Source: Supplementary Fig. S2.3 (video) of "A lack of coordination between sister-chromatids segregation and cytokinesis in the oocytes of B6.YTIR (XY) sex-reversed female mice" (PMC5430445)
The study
B6.Y-TIR mice carry X and Y chromosomes but can develop ovaries. The authors compare eggs from these XY females with eggs from XX littermates and study the second meiotic division.

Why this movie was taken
It is one of five time-lapse videos (S2.1-S2.5) following single eggs after parthenogenetic activation, that is, without sperm. This egg is from an XY female; whether it matured in vivo or in vitro is not stated for this video. Mature (MII) eggs that already had a first polar body were put in Ca2+-free M16 medium with 10 mM SrCl2 to activate them and filmed on an inverted microscope at 37 °C with 5% CO2. The view is a single greyscale transmitted-light panel with no fluorescent marker; chromosomes were stained with Hoechst only after filming ended. Parts of neighbouring eggs show at the edges. No clock or scale bar is visible in the first and last frames, and the frame interval is not given.

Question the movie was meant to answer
How does this egg behave after activation, what changes inside and around it, and when?

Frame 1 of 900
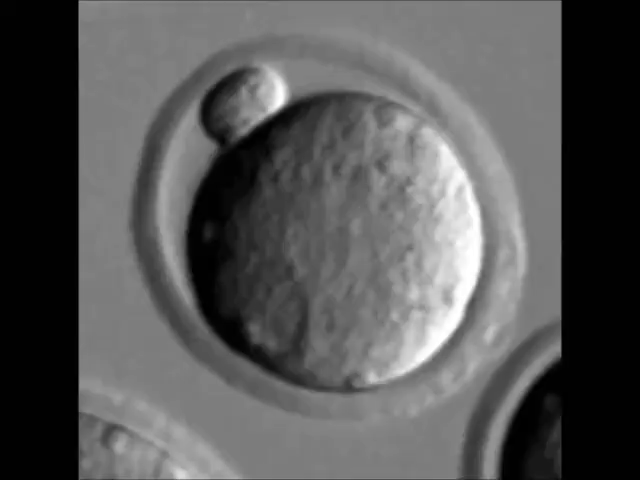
This is a mouse egg built for one very unequal division: a large cell packed with granular organelles and maternal stores, enclosed by the zona pellucida, with its first polar body in the perivitelline space. In normal mouse eggs, Emi2 holds the cell at metaphase II by inhibiting APC/C, which keeps cyclin B–CDK1 active and the sister chromatids joined on a spindle beneath the actin-rich cortex. Strontium replaces the sperm's signal: it drives repeated calcium release through IP3 receptors, CaMKII then promotes Emi2 destruction, and APC/C degrades securin and cyclin B. Chromatids separate, the spindle normally rotates, a small second polar body pinches off, and a pronucleus forms. The experiment asks whether an XY female's egg can carry out this sequence, which depends on where the spindle sits and how well it engages the cortex.

At present the egg shows no sign of having left arrest. It is nearly spherical, with a smooth outline, one intact, rounded polar body against its surface, and no furrow, second polar body or recognisable pronucleus. A faint curved boundary in the cytoplasm opposite the polar body cannot be identified. The spindle is not discernible without a chromosome label, so its position and integrity remain unknown, and strontium may already be acting.

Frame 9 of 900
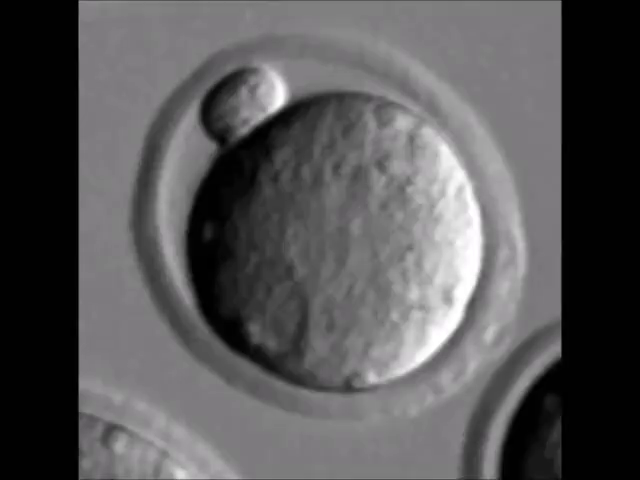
The egg cannot yet be judged for activity, because these frames repeat a single exposure and even the fine granular texture of the cytoplasm is unchanged. What that exposure shows is a resting form: a smooth, round cortex without furrow or bulge and a first polar body seated against the egg surface, so the actomyosin cortex is doing no visible work at any site where a second polar body could form.

This stillness therefore says nothing about whether the egg is responding. In mouse eggs generally, strontium-driven calcium rises and the loss of Emi2 and cyclin B precede any change in shape, and none of these would be seen in transmitted light. The egg could still be arrested at metaphase II or already be in the silent biochemical phase of activation.

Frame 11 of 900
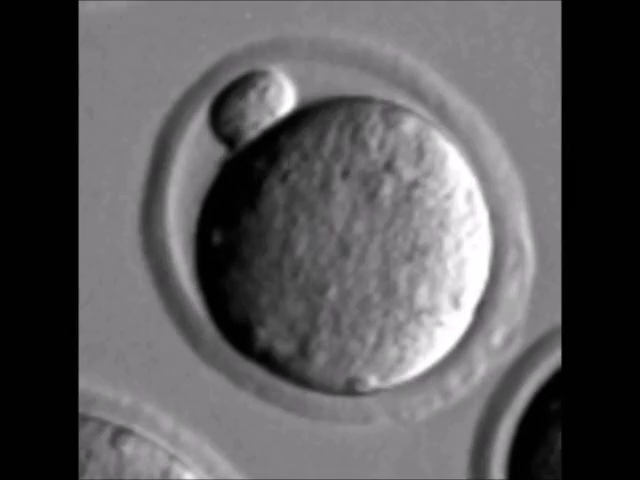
The egg still holds its arrested shape in this first new exposure. The cortex remains smooth and round, without a furrow or bulge, and the first polar body keeps its form and its seat against the egg, so actomyosin contraction has not visibly started. Inside, the granular organelles lie in a different pattern and the curved boundary opposite the polar body is hardly discernible.

Actin-driven flow, known in mouse eggs, could carry organelles like this, but the opening image was softer everywhere, zona included, and sharpens here, so the new texture cannot be credited to the cytoplasm alone. The egg, zona and neighbouring eggs also drift together by about 3% of the egg's diameter. For these reasons, losing the boundary cannot be read as spindle disassembly or movement; it was never identified as a spindle. A small irregularity at the far edge of the egg persists and does not grow, so it is not an emerging second polar body. Anaphase onset remains undetermined.

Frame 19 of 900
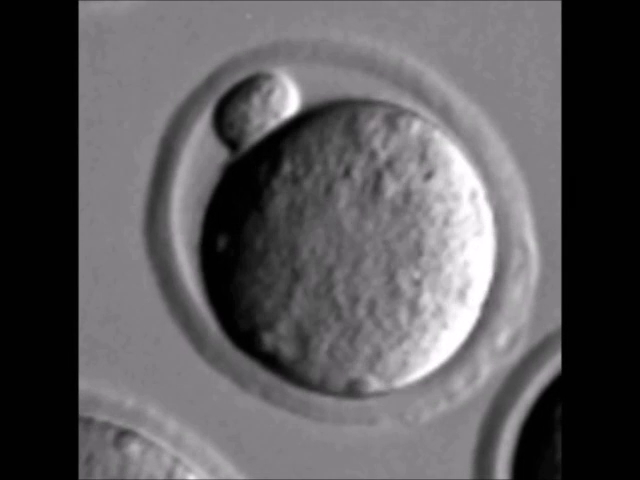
The egg's interior is mobile while its cortex holds still. The granular organelles have a new arrangement, but the egg keeps the same diameter and smooth round outline, and the first polar body stays attached at the same place. The small spot near the cortex below the polar body and the irregularity at the far edge also persist, moving only with the slight drift of the whole field. Their persistence makes a large focus change less likely and favours real organelle movement, probably actin-driven stirring, although the image is still sharpening slightly and a small focus shift could contribute. With no consistent direction visible, this is not evidence of organised streaming.

Without a furrow or cortical bulge, the egg shows no visible sign of anaphase or second polar body formation.

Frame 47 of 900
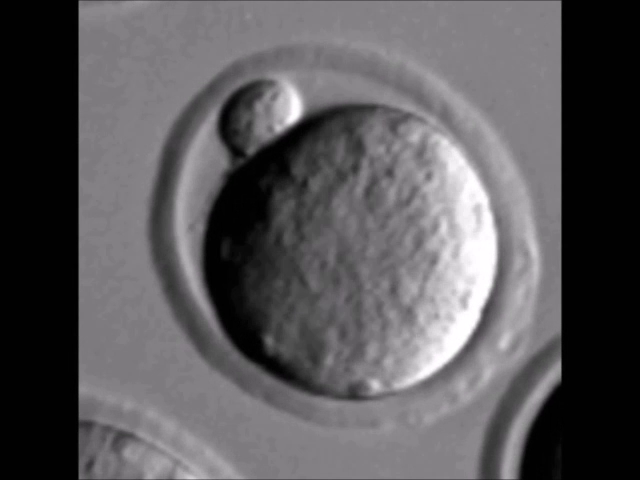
The egg keeps stirring its contents but has not begun to divide. Its granular organelles take up a new arrangement with each fresh exposure, while its diameter stays constant and the spot near the cortex and the irregularity at the far edge stay in place. Movement in no consistent direction fits local actin-driven mixing rather than organised streaming away from a cortical spindle.

The first polar body looks slightly rounder and narrows to a small point where it meets the egg. Its interior is also rearranged, so it has probably relaxed or tilted a little, though a slight focus change could look similar.

The egg is not evenly round, as I implied earlier: its cortex is flattened beneath the polar body, with a slight shoulder at one end, and this was already present at frame 19. The polar body's contact could cause this, or cortical tension there; in mouse eggs the actin-rich cortex over the spindle is often nearby. Without progressive bulging or furrowing, it is not evidence of anaphase.

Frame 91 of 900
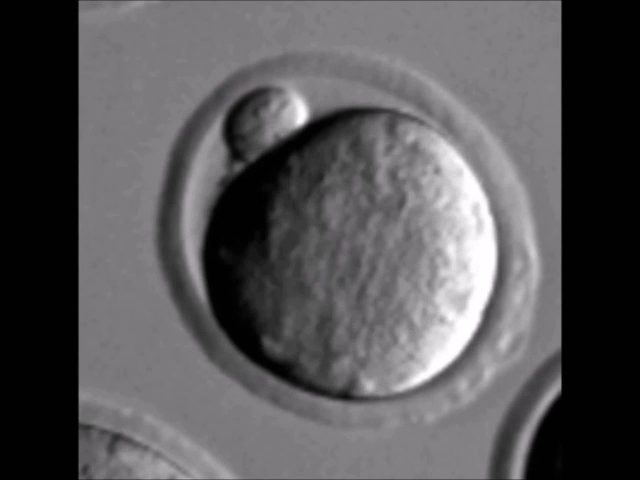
The egg is reshaping the cortex beneath its first polar body, but it has not begun a recognisable second division. The flat stretch there has deepened slightly: this side of the egg has moved inward with the polar body, leaving a more distinct shoulder, while the opposite side holds its place. The perivitelline gap beside the shoulder is narrower, though field drift and a possible small focus shift or egg rotation account for some of this. Local cortical actomyosin tension may be rising, as can precede polar body extrusion over a spindle, but there is no furrow or outward bulge, and the spindle is not visible.

Small granular material now shows at the polar body's narrow attachment, probably old midbody remnant or debris exposed by a slight tilt.

Organelles keep mixing, with a somewhat streaky lengthwise texture that is too inconsistent to call streaming. The spot near the cortex has faded and the far-edge irregularity has lost its rounded form, which weakens my frame 19 argument against a focus change.

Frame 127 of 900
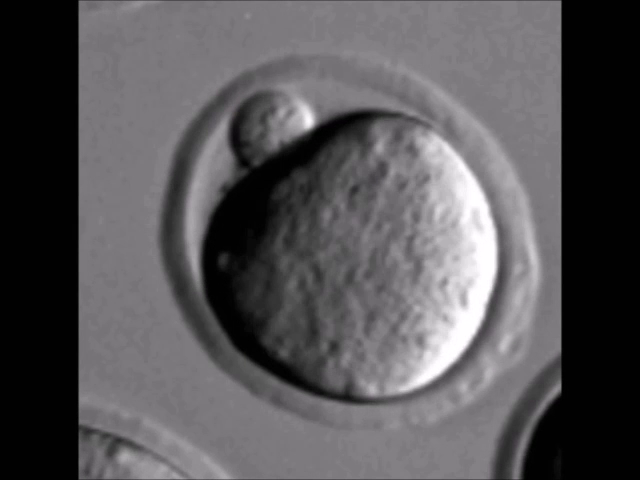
The egg is still slowly reshaping the cortex beneath its first polar body. The flat stretch is now almost hollow where the polar body rests, with a rounded shoulder on either side, and the perivitelline gap beside the lower shoulder is narrower again. The change is gradual and continues the trend seen at frame 91, while the opposite cortex keeps its curve. This suggests local actomyosin tension, perhaps above a spindle entering anaphase, where mouse eggs can indent before one side pinches off. The polar body pressing between zona and egg could make the same dent, and slight drift adds to the apparent shift. The egg has no sharp furrow or second polar body.

Organelles keep mixing, and the lengthwise streaks have given way to a more evenly pitted texture, so they were not sustained streaming. The spot near the cortex is distinct again, so its fading at frame 91 was probably a small focus or position change rather than a loss.

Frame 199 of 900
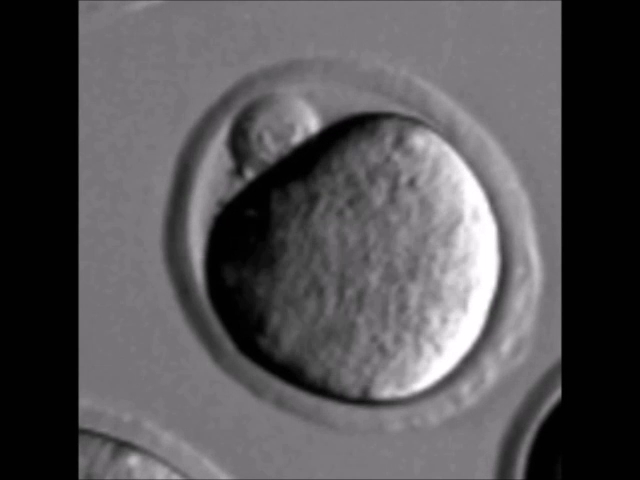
The first polar body is swelling and fading, and the egg's face beneath it is pushed in and straightened. The polar body's radius grows by nearly a tenth over this interval while its contrast falls steadily and its granules draw together around a smoother, rounded area. Water entering a failing cell would dilute its contents and lower its refractive contrast in this way, so it is probably degenerating, though a slight tilt may add to the change. The egg's cortex beneath it moves further inward, and the shallow hollow noted at frame 127 flattens into a straight face with a more angular lower shoulder, while the opposite cortex keeps its curve. A swelling body wedged between zona and egg explains this at least as well as local actomyosin tension over an anaphase spindle, and no furrow has formed.

The shadowed, granule-poor zone inside the shoulder has widened, and a small spot now shows within it as the older cortical spot fades. This contrast also darkens where the surface steepens, so I cannot identify a spindle. Organelles elsewhere keep mixing without sustained direction.

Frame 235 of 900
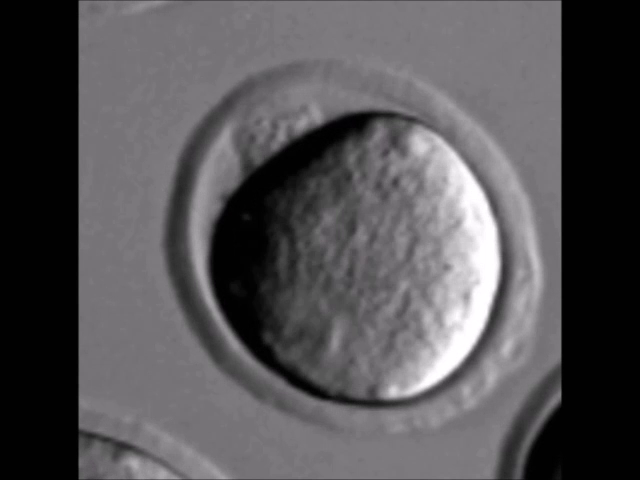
The first polar body has abruptly broken down after swelling and fading. Its outline stays smooth and domed, growing slightly and losing contrast through most of this interval, then is lost between neighbouring exposures, leaving a low-contrast patch of granules against the egg. The egg and zona stay sharp, so this is not a focus change. Its membrane probably ruptured after water had entered: soluble contents escape, and the refractive difference that made it stand out disappears, leaving organelle remnants. The first polar body is often short-lived in mice, and another activated egg in this series loses its own in the same way, so this need not be a response to strontium or part of meiosis II.

The egg's flattened face begins to bow outward in the same step. This supports the swollen polar body having pressed on it, and weakens my earlier suggestion of actomyosin tension over an anaphase spindle. Granules also moved back into the granule-poor shoulder before the rupture, so its widening at frame 199 was transient. The egg shows no furrow or second polar body.

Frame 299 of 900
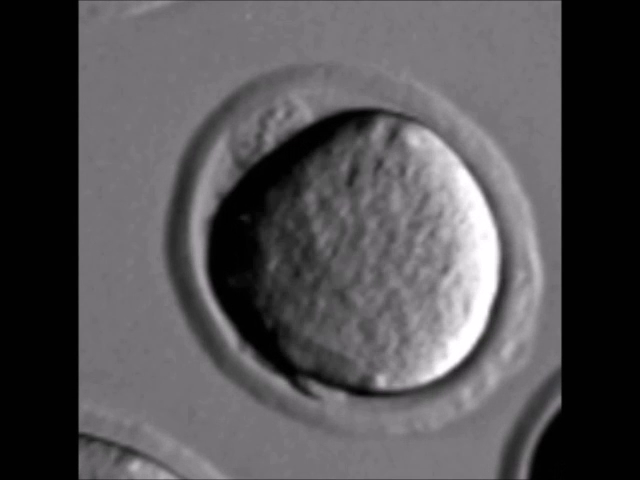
The egg has most likely entered anaphase II and begun to pinch off a second polar body, about 130° round its surface from the first. A short stretch of cortex becomes irregular, then flattens and sinks away from the zona, and a cleft opens at one end of it, leaving a thin pointed projection over the perivitelline space. Beneath the sunken stretch, a smooth, granule-poor band about a quarter of the egg's diameter long becomes distinct, lying along the cortex. In strontium-activated mouse eggs, the anaphase spindle starts parallel to the cortex and its midzone first induces a furrow on one side only, beside the protruding actomyosin cap; together they turn the spindle (PMC3179692). The one-sided cleft and band fit that stage, and another egg in this series forms a similar cleft and flap before its second polar body separates. The band is probably the spindle excluding organelles, but without a chromosome label this stays a guess, and a membrane fold or bleb is not excluded.

This site makes the cortex beneath the first polar body, which I had favoured, a less likely spindle position. The ruptured polar body persists as a faintly outlined ghost, its granules gathered into a tighter chain.

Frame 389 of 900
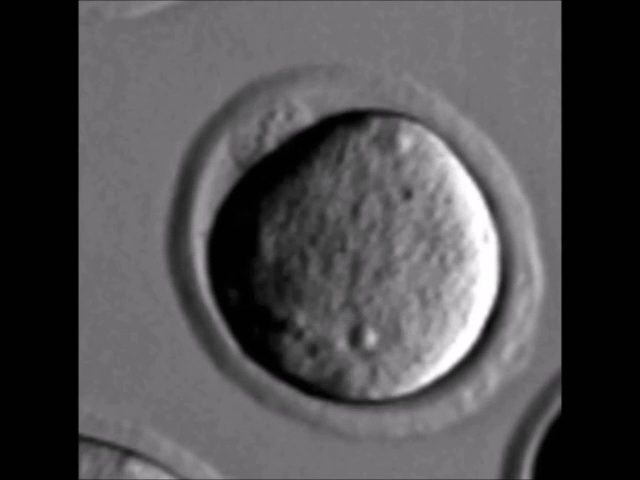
The egg's furrowing becomes two-sided, then is lost from view. The granule-poor band persists at first beneath the first cleft; then a second notch cuts in at its other end, so the two flank a domed patch of cortex about a fifth of the egg's diameter wide. In mouse eggs, furrows on both shoulders of the protruding cap follow spindle rotation and cut off the second polar body (PMC3179692). The band breaks up as granules move in, as it would if the spindle turned or disassembled. The projection then disappears and the outer edge smooths over, but the patch with its flanking notches stays visible inside the outline for several more exposures. The lobe may therefore be turning above or below this plane, so that the egg's edge hides it. An incomplete furrow that relaxed and returned its chromatids to the egg would also smooth the edge, and this view cannot decide.

By the end, a compact round body has appeared deeper in the cytoplasm, preceded by a dark pit nearby, with smaller pits beside the patch. Its shading runs the same way as the egg's, suggesting dense material rather than a fluid vacuole. It could be a nucleolus-like body of a forming pronucleus, or a lipid droplet or other inclusion; no nuclear envelope is clear.

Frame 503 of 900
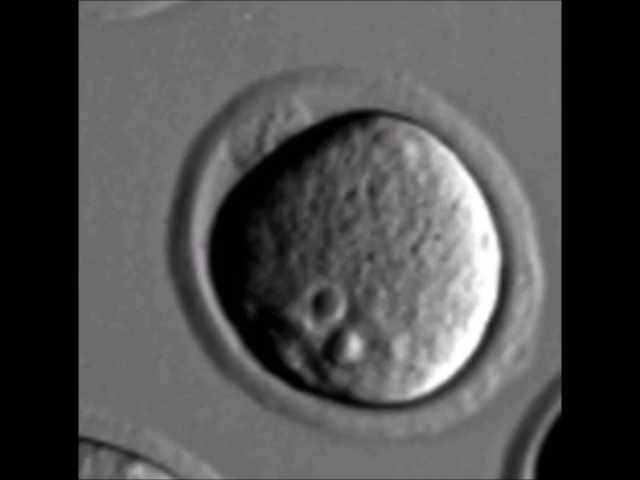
The egg now appears to be leaving meiosis and building nuclei beside the site where its cortex furrowed. The dense round body enlarges steadily, from about 9% to 12% of the egg's diameter. The small pits beside it, three at most, reduce to one rounded body, which also grows and gains a distinct pale rim by the end. In mouse zygotes, several small nucleolus precursor bodies form and fuse into one as a pronucleus assembles (PMC6101414), although fusion itself is not clearly resolved here.

The bodies could lie in two pronuclei, one around each chromatid set if both stayed in the egg, or both in a single pronucleus. Fusing lipid droplets or vacuoles remain possible, since no complete envelope or chromosomes can be identified. Still, their joint growth strengthens the nuclear reading and makes a fixed inclusion less likely.

Between them and the cortex, a smooth patch persists with a dark indentation at each end, then becomes streaked and folded. It may be the second polar body lying across the egg in this view, or cortex still remodelling after a furrow that relaxed. No second polar body stands out in profile; elsewhere organelles keep mixing.

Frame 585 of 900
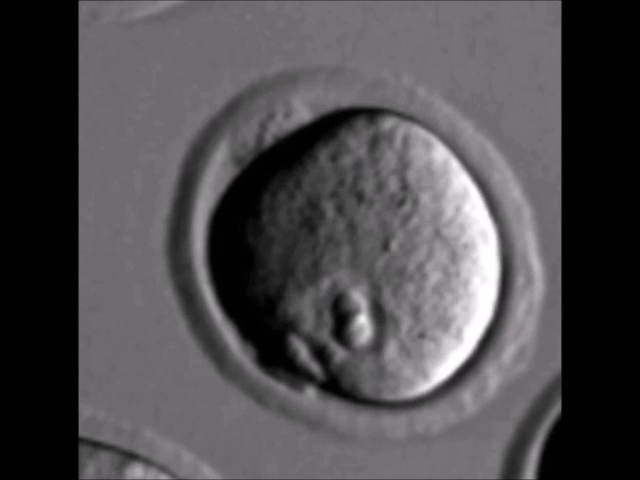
The egg now shows a flattened lobe between its cortex and the zona, at the site where it furrowed, and this is the first view of a probable second polar body in profile. The folds there sharpen into a lens-shaped structure, the edge becomes notched, and by the last few exposures a thin wedge ending in a small bright tip lies outside the egg's main contour. A polar body cut off earlier and now rolling into profile would appear like this, with the lens perhaps part of the seam between it and the egg; fresh actomyosin contraction around a lobe that had stayed attached is the alternative. Whether it is sealed off or contains chromatids cannot be seen.

The two presumed nucleolus precursor bodies meanwhile come together, probably within or between forming nuclei. Their approach is uneven: they overlap early, separate again, then touch and look partly joined by the end, while shifting slightly deeper into the cytoplasm. One lying over the other in this projection would look the same as merging, so fusion is not shown. A smooth, granule-poor zone has become clearer around them, with a faint curved edge beyond one body, but one shared pronucleus, two small nuclei pressed together, or even droplets cannot be separated without a complete envelope or a chromosome label.

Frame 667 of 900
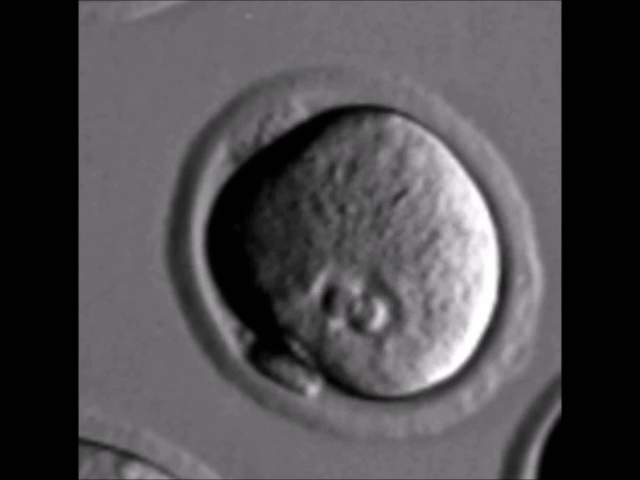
The egg's probable second polar body comes into fuller view. The flattened lobe widens gradually and becomes more distinct against the zona, its tip brightening, while the egg's edge beneath it draws inward, the lens-shaped fold narrows and a small rounded bleb stands beside the lobe's other end. A slow roll bringing an already extruded, flattened polar body into profile explains this well, because the furrowing at this site came long before; late actomyosin constriction could also do it. Whether the lobe is sealed off or contains chromatids still cannot be seen.

The presumed nucleolus precursor bodies stay separate. After appearing almost merged, they turn side by side within a few exposures, and one then stands out as a rounded body with the other partly overlapped on the side nearer the first polar body. Liquid-like nucleolar bodies that had truly fused would not be expected to part so readily. Nuclear rotation or egg roll would explain the turn, so one versus two pronuclei remains open.

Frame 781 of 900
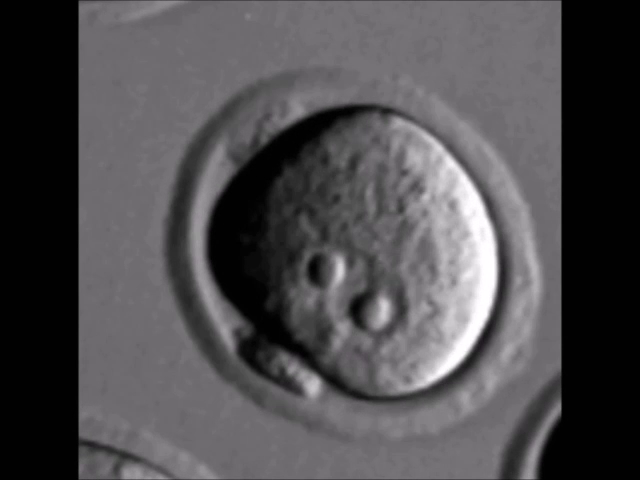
The egg now holds two clearly separate, rounded presumed nucleolus precursor bodies, which fits a cell that has left meiosis and entered an interphase-like state. The overlapped body comes fully into view beside its partner. They stay close at first, then move apart around the middle of the interval and hold a gap of less than one body's width. Each keeps a diameter of about 12% of the egg's, so the earlier growth has stopped. Swelling of one shared pronucleus could carry them apart, but each has a partial rim or smooth halo, so two small pronuclei are at least as plausible. No complete envelope settles this.

The flattened lobe persists with a firmer outline and a more granular interior, while the lens-shaped fold disappears and the egg's edge beneath it becomes smooth. This strengthens the reading of a second polar body, probably sealed off, although its chromatids cannot be seen. The two readings pull against each other: after strontium and a second polar body, mouse eggs usually form one pronucleus, and in 94% of cases it held a single nucleolus precursor body (PMC6101414). Two lasting bodies therefore suggest either that extra chromatids stayed in the egg or that nucleolar fusion is unusual here.

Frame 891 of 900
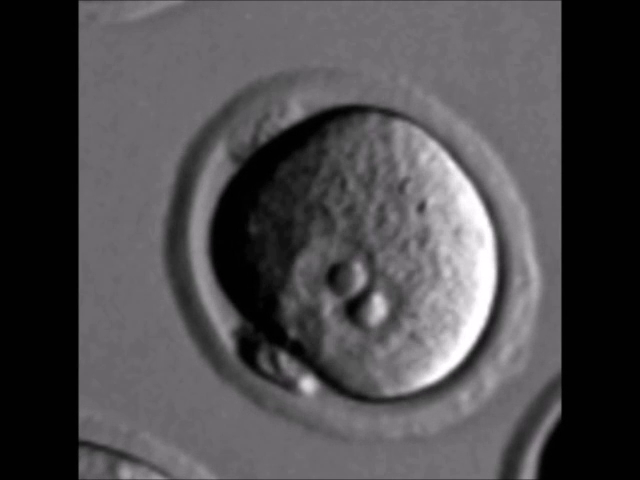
The egg is drawing its two presumed nucleolus precursor bodies together again, this time within a clearer nuclear region. The body lying deeper, nearer the egg's centre, moves steadily toward its partner, which hardly shifts; the gap closes until they nearly touch, while both stay round and similar in size. Nuclear rotation, movement within one nucleus, or microtubule- and actin-driven movement of two small nuclei could all do this. The reversal argues against my frame 781 suggestion that swelling of a shared pronucleus was carrying them apart.

A smooth, granule-poor zone with a curved outer edge becomes clearer around the moving body late in the interval, probably the nearest view yet of a pronuclear boundary. It does not clearly enclose both bodies, so one pronucleus or two closely apposed remains open. The cytoplasm has also quietened: granules shift between exposures only about half as far as they did while the cortex was furrowing, which fits an egg settling into interphase.

The flattened lobe stays in place beside a smooth egg edge, its contents now coarser, which supports a persistent second polar body that may be starting to degenerate. The egg shows no cleavage furrow; the Hoechst stain would be needed to locate its chromosomes.

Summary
A mouse egg activated by strontium should destroy Emi2 and cyclin B, separate its chromatids, pinch off a second polar body through actomyosin contraction over the spindle, and build a pronucleus. None of these molecules, nor the chromosomes, is visible here. The egg stirred its organelles but showed no division through frame 235. The first polar body swelled and faded, pressing the egg's face inward, then collapsed within one exposure just before frame 235, and the face beneath it bowed out. By frame 299 the cortex about 130° away had flattened over a granule-poor band, probably the spindle, and opened a one-sided cleft. A second notch followed, flanking a domed patch, and by frame 389 the outer edge was smooth again. Two round bodies, probably nucleolus precursors, then appeared and grew (frames 389–503), suggesting exit from meiosis. They neared, separated and neared again through frame 891. A flattened lobe, probably the second polar body, came into profile at the furrow site by frame 585 and stayed. It most likely formed during the furrowing of frames 299–389 and was hidden until it rolled into view.

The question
The movie answers this largely. The egg responds to activation: its first polar body is lost by frame 235, it furrows at one cortical site (frames 299–389), develops presumed nuclear bodies (frames 389–503) and carries a probable second polar body in profile from frame 585. It does not cleave. The order of these events is clear, but real times are not: about 100 exposures, each held for about nine frames, were taken at an unknown interval. Anaphase, sealing of the lobe, its chromatid content and the number of pronuclei remain unresolved. One egg without an XX comparison cannot show whether its behaviour is typical of XY females.

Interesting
The first polar body grew by nearly a tenth in radius and lost contrast before its outline vanished within one exposure step (frames 127–235). This probably means osmotic swelling and membrane rupture; I am fairly sure of the swelling and collapse, but not of their cause. Another activated egg in this series loses its first polar body in the same way. A membrane-impermeant dye with annexin V, in activated and unactivated eggs, would test timing and dependence on strontium.

The cortex furrowed on one side and then both, as strontium-activated mouse eggs do while the anaphase spindle rotates (PMC3179692), and another egg in this series goes from a similar cleft to a second polar body seen in profile. Here the edge smoothed before the lobe appeared, so an early polar body probably turned out of view and back, although delayed or unstable cytokinesis remains possible. Confidence is moderate. Three-dimensional imaging of actin, membrane and chromosomes would separate these, and photoactivated cytoplasmic dye would test sealing.

The two presumed nucleolus precursor bodies repeatedly approached without fusing (frames 585–891). Parthenogenetic mouse eggs with one pronucleus nearly always end with a single such body (PMC6101414), so two lasting bodies may mean two pronuclei and retained chromatids, or impaired fusion in one. I am moderately sure they are nuclear. Live histone and lamin markers with nucleophosmin staining would test this, and low-dose nocodazole or cytochalasin would test what moves them.

